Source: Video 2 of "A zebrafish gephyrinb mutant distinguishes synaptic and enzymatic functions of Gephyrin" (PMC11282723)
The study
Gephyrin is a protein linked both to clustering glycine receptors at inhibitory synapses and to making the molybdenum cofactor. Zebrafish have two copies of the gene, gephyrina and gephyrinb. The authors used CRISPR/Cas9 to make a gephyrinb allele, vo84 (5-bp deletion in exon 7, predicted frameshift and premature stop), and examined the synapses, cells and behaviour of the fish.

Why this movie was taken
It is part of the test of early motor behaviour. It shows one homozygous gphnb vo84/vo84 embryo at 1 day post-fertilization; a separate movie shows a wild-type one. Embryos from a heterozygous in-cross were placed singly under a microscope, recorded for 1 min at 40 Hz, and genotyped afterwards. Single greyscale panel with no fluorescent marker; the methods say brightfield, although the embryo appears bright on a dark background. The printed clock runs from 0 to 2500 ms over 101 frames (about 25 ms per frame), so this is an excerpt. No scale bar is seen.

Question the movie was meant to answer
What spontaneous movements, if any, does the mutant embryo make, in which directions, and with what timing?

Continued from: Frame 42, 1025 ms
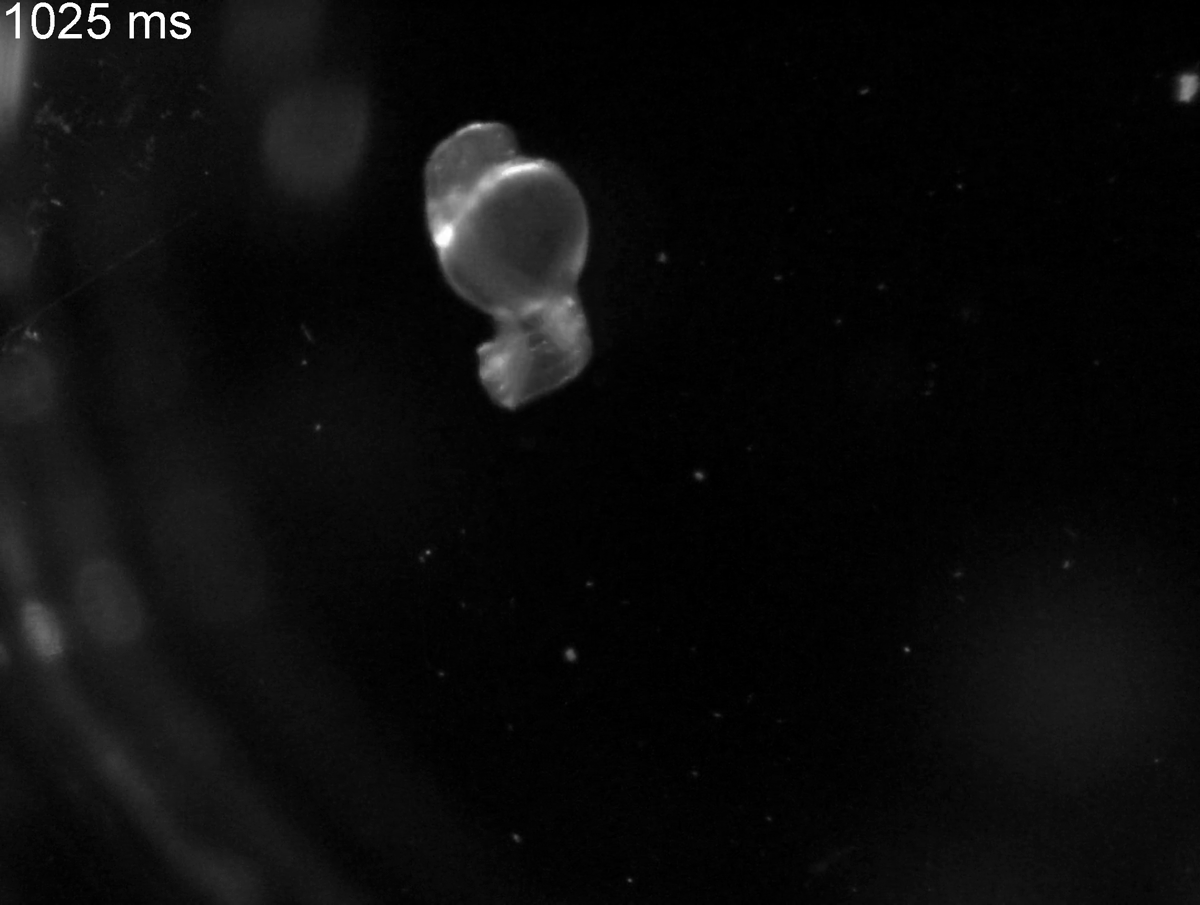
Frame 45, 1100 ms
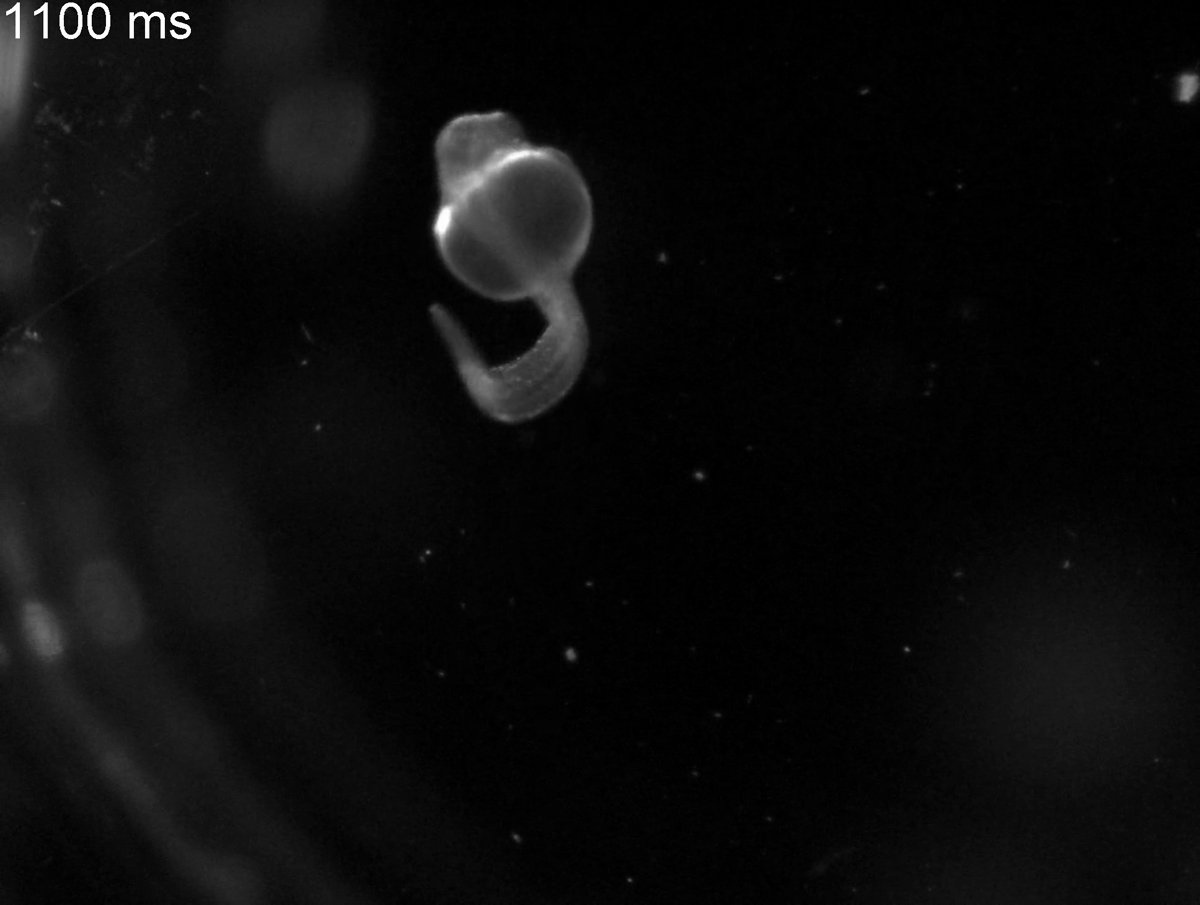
The embryo is now uncoiling its tail quickly. The fold opens between 1025 and 1050 ms, separating the tail from the yolk, and the tip is free beside the yolk by 1075 ms. It keeps swinging outward at much the same pace to 1100 ms, while the bend partway along the tail widens into a smoother curve.

The tip swings out somewhat more slowly than it swung in at its fastest, yet the speeds are close. Tension on the contracting flank has therefore probably dropped sharply, leaving elastic recoil of the notochord and stretched flank to drive the opening. A contraction on the opposite flank remains possible.

The head and yolk keep rolling, and a faint band, probably the trunk seen through the yolk, now crosses the middle of it, so the front is still reorienting. The tail's smooth lengthwise lines show no buckling after this strong bend. Relaxation is incomplete, because the tail remains curled well beyond its resting bend.

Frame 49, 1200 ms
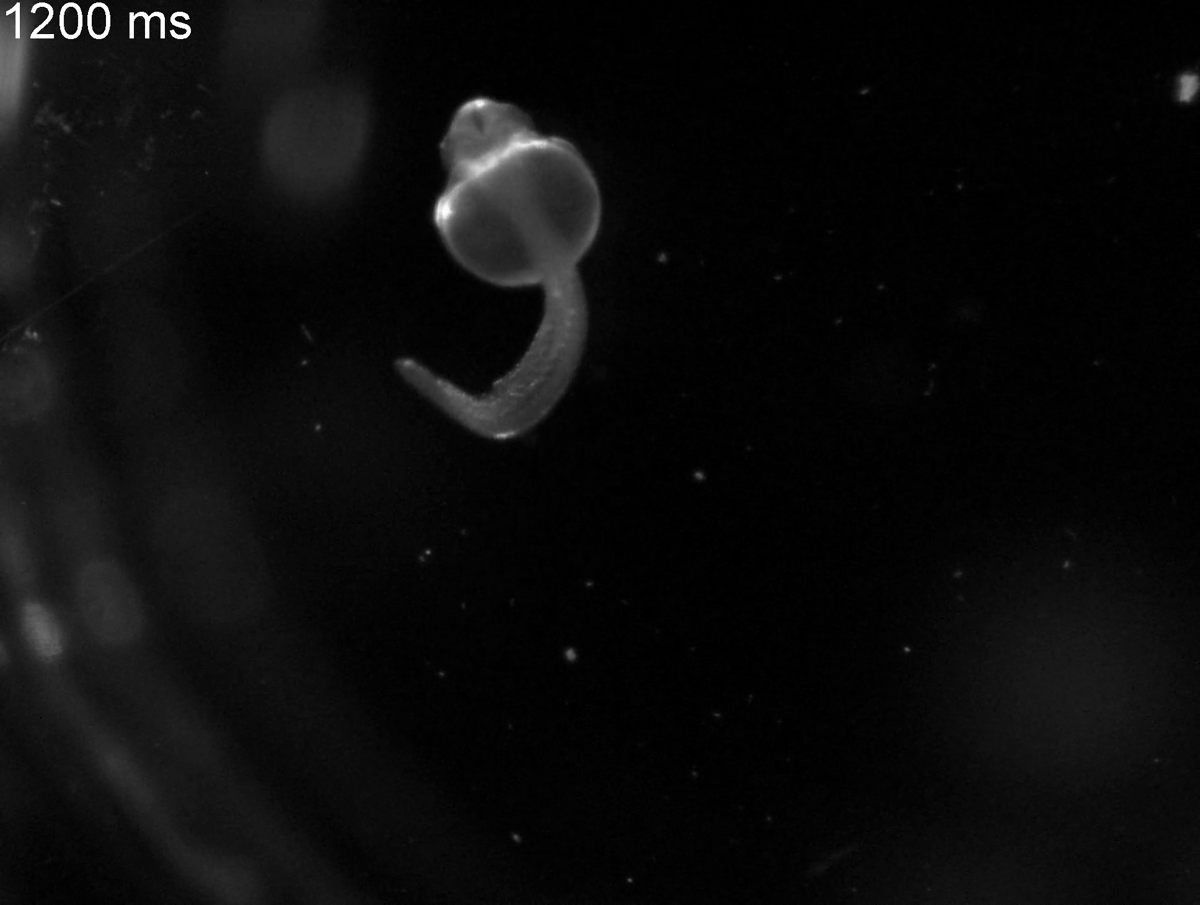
The embryo continues to relax, but more slowly, as the tail opens outward and the sharp fold behind the yolk straightens into a shallow curve. The tip moves less per frame by 1200 ms than just after 1100 ms, with no renewed acceleration. This fits elastic recoil of the notochord and stretched tissue running down against water drag, and makes a strong contraction of the opposite flank less likely, though a weak one could go unseen.

The trunk-tail junction is now nearly straight while a marked bend persists partway along the tail. The tail muscle segments are therefore probably losing tension later than the front ones, echoing the head-to-tail order of the contraction. The head also keeps rolling, exposing a dark hollow, perhaps a brain ventricle or eye, and the trunk band still crosses the yolk, so the embryo has not regained its original side-lying pose. About 850 ms after onset, this mutant has neither overshot nor begun another coil.

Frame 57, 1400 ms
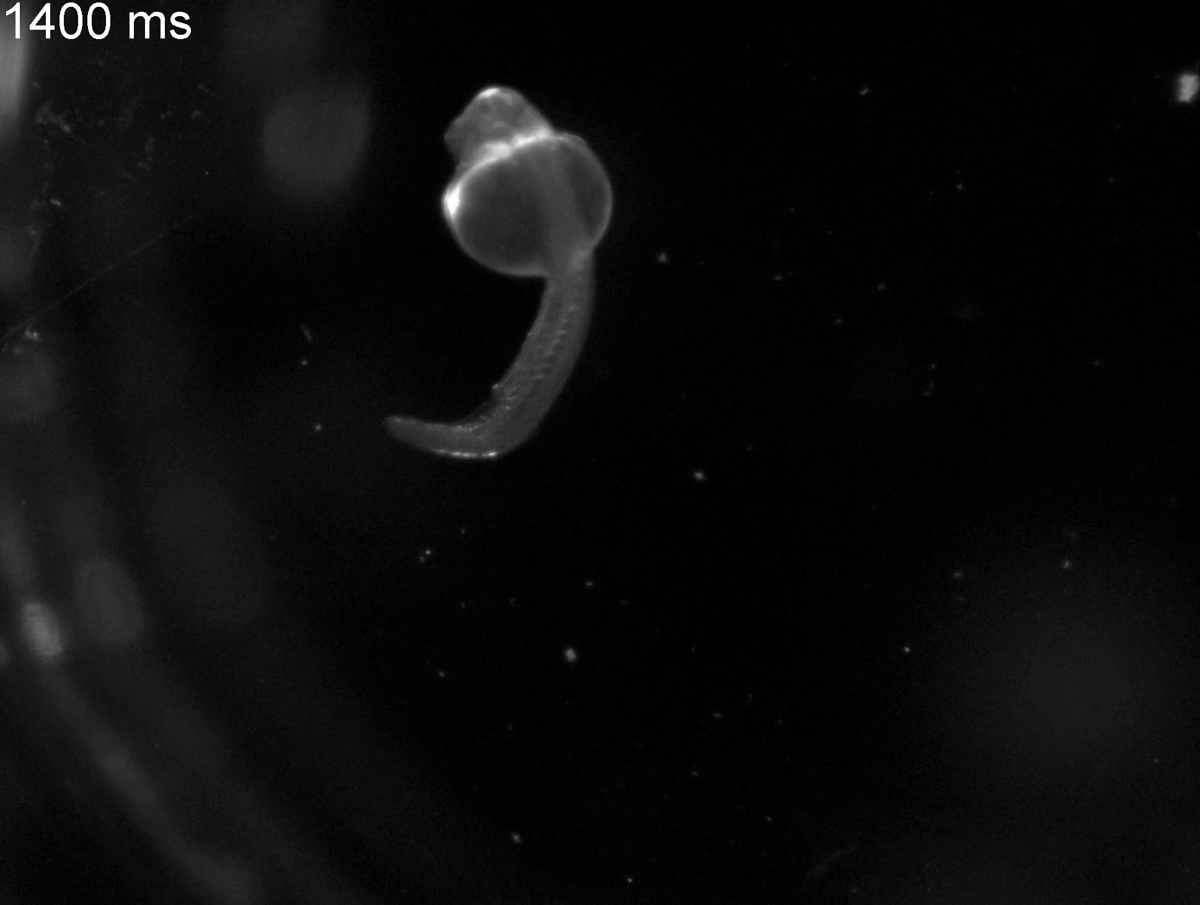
The embryo is nearing the end of its relaxation, with the tail still drifting open but slowing. The tip's steps shrink to roughly a quarter or a third of their size by 1400 ms, without reversal or a new twitch. This smooth decay fits tissue recoil and fading muscle force working against water drag, with no sign of a strong counter-contraction. A weak burst on either flank would not be visible.

The front of the tail straightens into a shallow arc, while the bend farther back opens and its corner shifts slightly toward the tip. Straightening is thus still proceeding tailward, probably because the rear segments held tension longest, although slow viscoelastic recovery could look similar.

The trunk band slides toward one edge of the yolk as the head turns, so the body is probably rolling back toward its side-lying pose. About 1,050 ms after onset, the coil has been followed by neither a second coil nor a spasm.

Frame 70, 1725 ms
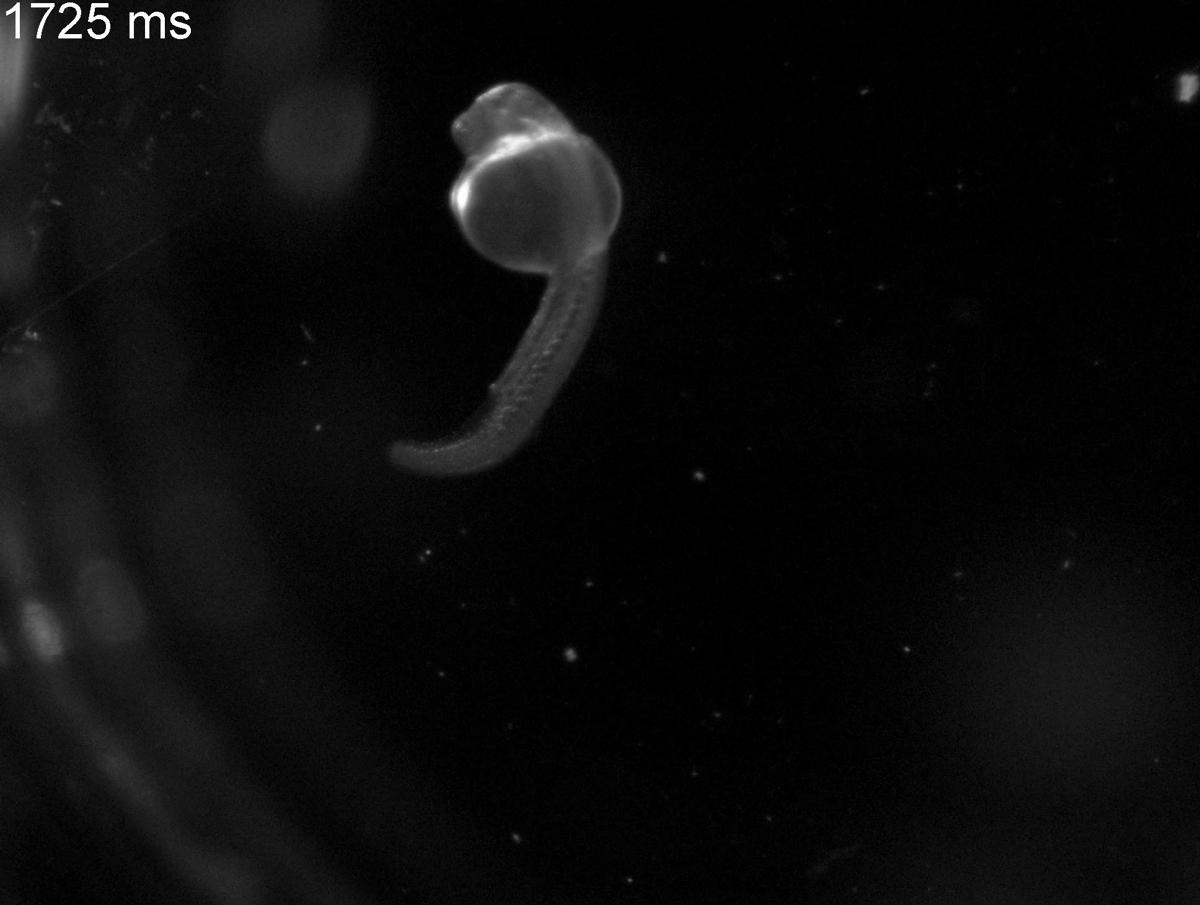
The embryo has almost finished relaxing and is now creeping back toward its resting pose, with no sign of fresh motor drive. The tail tip drifts outward ever more slowly, covering a little over two-fifths of this interval's distance in the first 100 ms and the rest in the following 225 ms. The angular bend partway along the tail softens into a broad curve. This is the pattern expected when muscle tension is nearly gone and stretched tissue recovers viscoelastically against water drag. Some of the remaining bend is probably the resting curve seen at the start.

The body also rolls. The trunk band moves toward the edge of the yolk, leaving a narrowing crescent of yolk beyond it, the head turns toward profile, and the bright line on the outer edge of the tail fades as that surface turns. The weight of the yolk may help settle the embryo onto its side.

About 1,375 ms after onset, neither flank has visibly contracted again, so the mutant has made one coil that ended in orderly relaxation.

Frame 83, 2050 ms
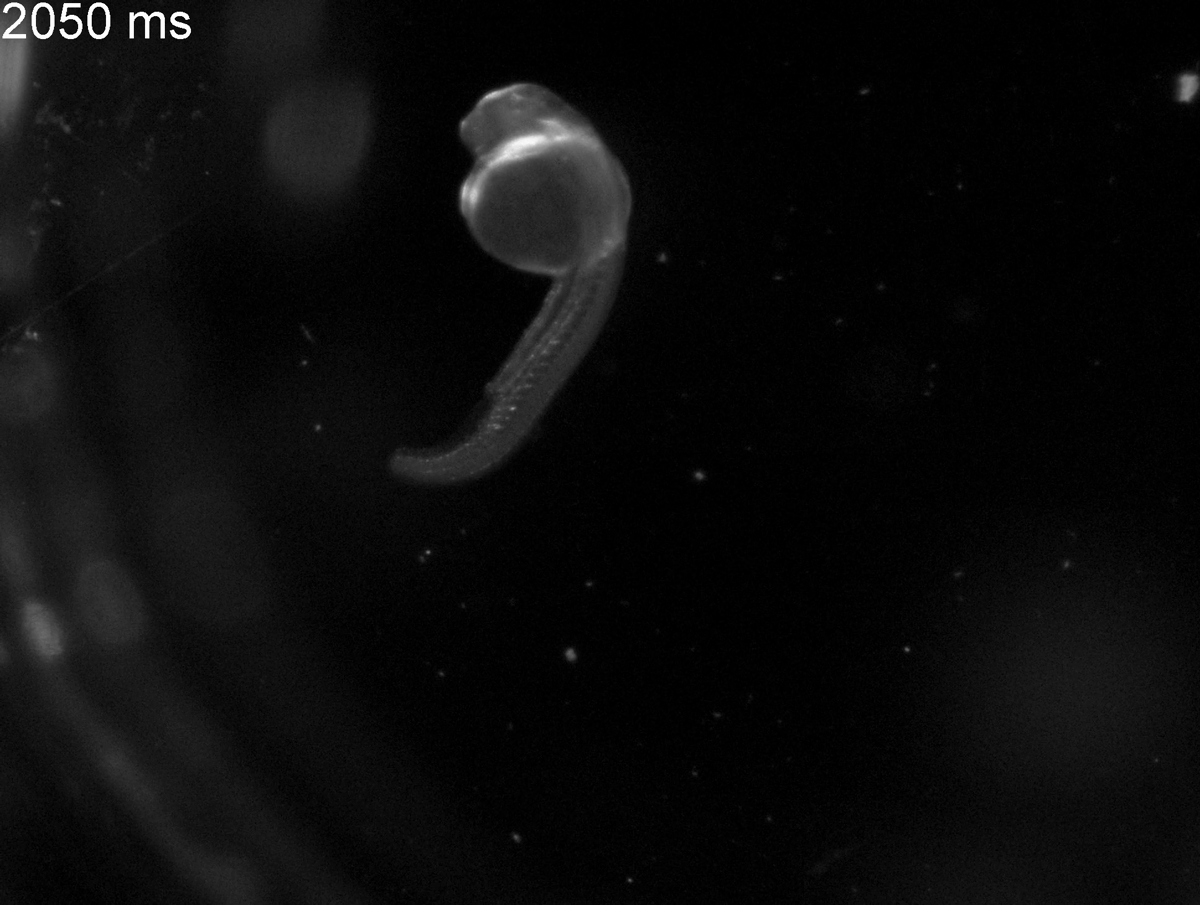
The mutant is now settling back onto its side more than it is uncoiling. The tail tip creeps outward by only a small fraction of its own width, mostly before about 1900 ms, and then nearly stops, while the bend partway along the tail opens only slightly further. Coil-related muscle tension has therefore probably almost gone, and much of the remaining curve may be the resting posture.

The body keeps rolling at a slow, smooth pace. The trunk band moves closer to the outer edge of the yolk, leaving only a thin crescent of yolk beyond it, and the head turns further toward profile. Roll continuing while the tail's bend hardly changes suggests passive settling, probably helped by the yolk's weight, although weak trunk muscle tone cannot be excluded.

About 1,700 ms after onset, neither flank has visibly contracted again. That quiet fits a normal pause between coils, but is too short to establish this mutant's coiling rate.

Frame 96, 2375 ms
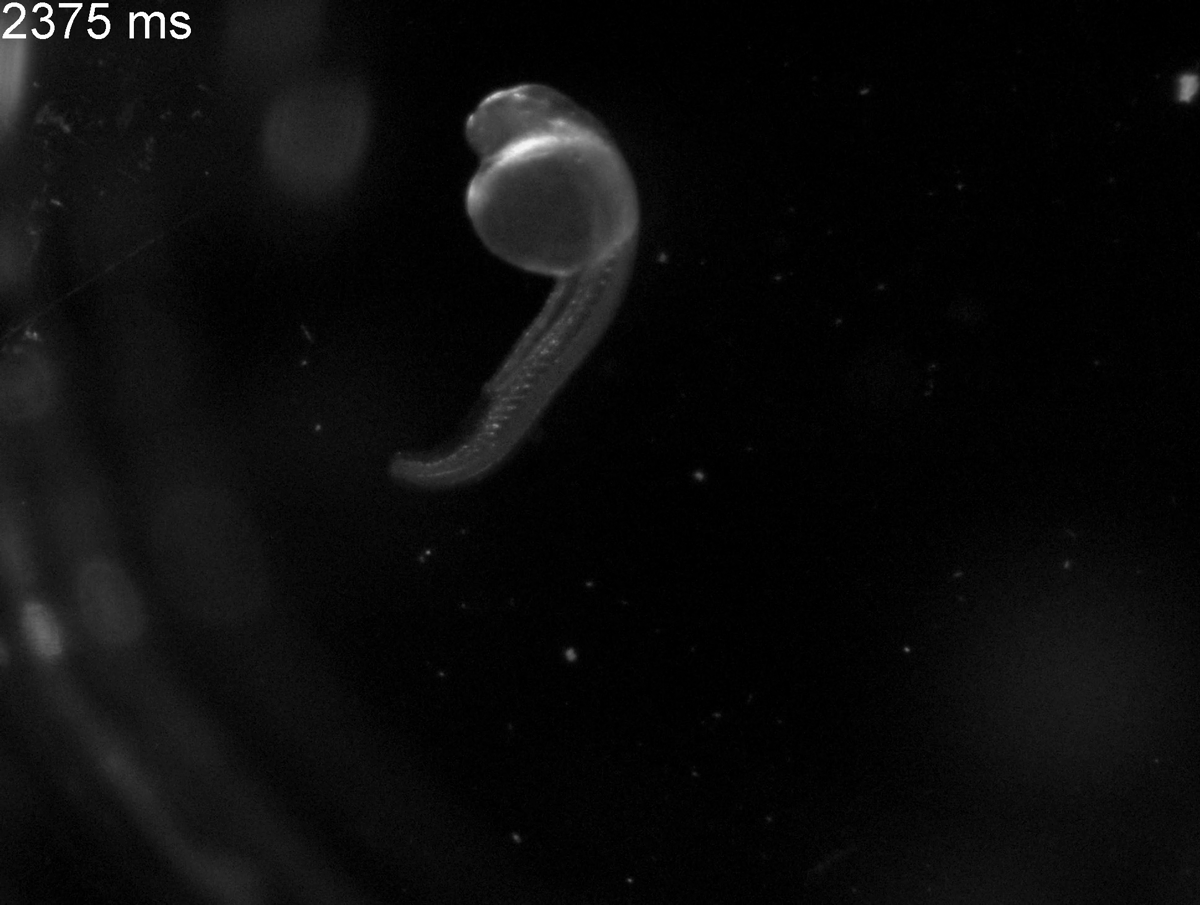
The mutant has all but finished settling onto its side, with no visible new motor burst. The tail tip and its bend creep only a few percent to about a seventh of the tip's width, while the head and yolk complete a slow, smooth roll. By about 2200 ms the trunk covers the last thin crescent of yolk and forms the outer contour itself, and the head comes further into profile. The segmental pattern along the flank also becomes visible nearer the yolk as that flank turns toward the viewer.

Movement almost confined to the front, without bending, strengthens the reading of passive settling over renewed muscle drive. The remaining tail bend is probably close to resting posture, since it is now opening so little.

About 2,025 ms after onset, the spinal network has produced one visible coil and then quiet. In other work, wild-type coils alternate sides [PMC4925712]. With a single coil here, this excerpt cannot test whether that alternation survives losing gephyrinb.

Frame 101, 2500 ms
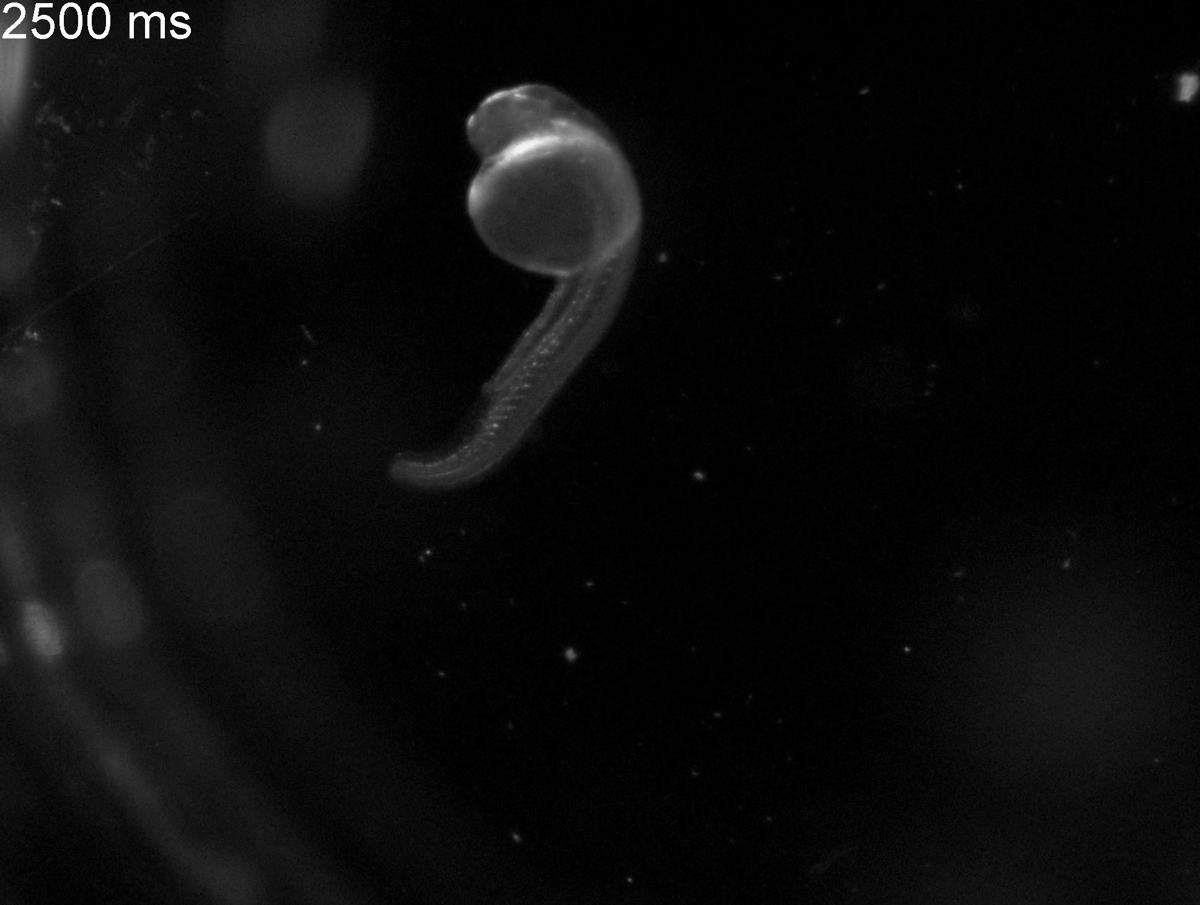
The mutant is now essentially at rest, with only the last trace of passive settling left. The trunk and yolk shift by a barely detectable amount, while the tail and its bent tip hold almost still. No new burst moves either flank by about 2,150 ms after onset, when the excerpt ends.

The spinal network of this gephyrinb mutant has therefore produced one visible movement: a full coil that built up from the front, folded the tail over itself, held briefly and relaxed without spasm. The bend was probably one-sided, but the side view leaves the contracting flank unidentified.

A one-sided coil says little about inhibition across the midline, because in other work such coils persist when glycine is blocked. The quiet afterward is more telling: near this age, blocking glycine turns coils into runs of three or four [PMC8492062], and no second coil follows here. That fits inhibition being adequate, perhaps through gephyrina or receptors that cluster without gephyrinb, but one event is weak evidence. The movie shows neither synapses nor receptors, so a partial loss of glycine signalling could go unnoticed. Coiling rate, the share of multiple coils and left-right alternation need longer recordings and comparison with wild-type siblings.

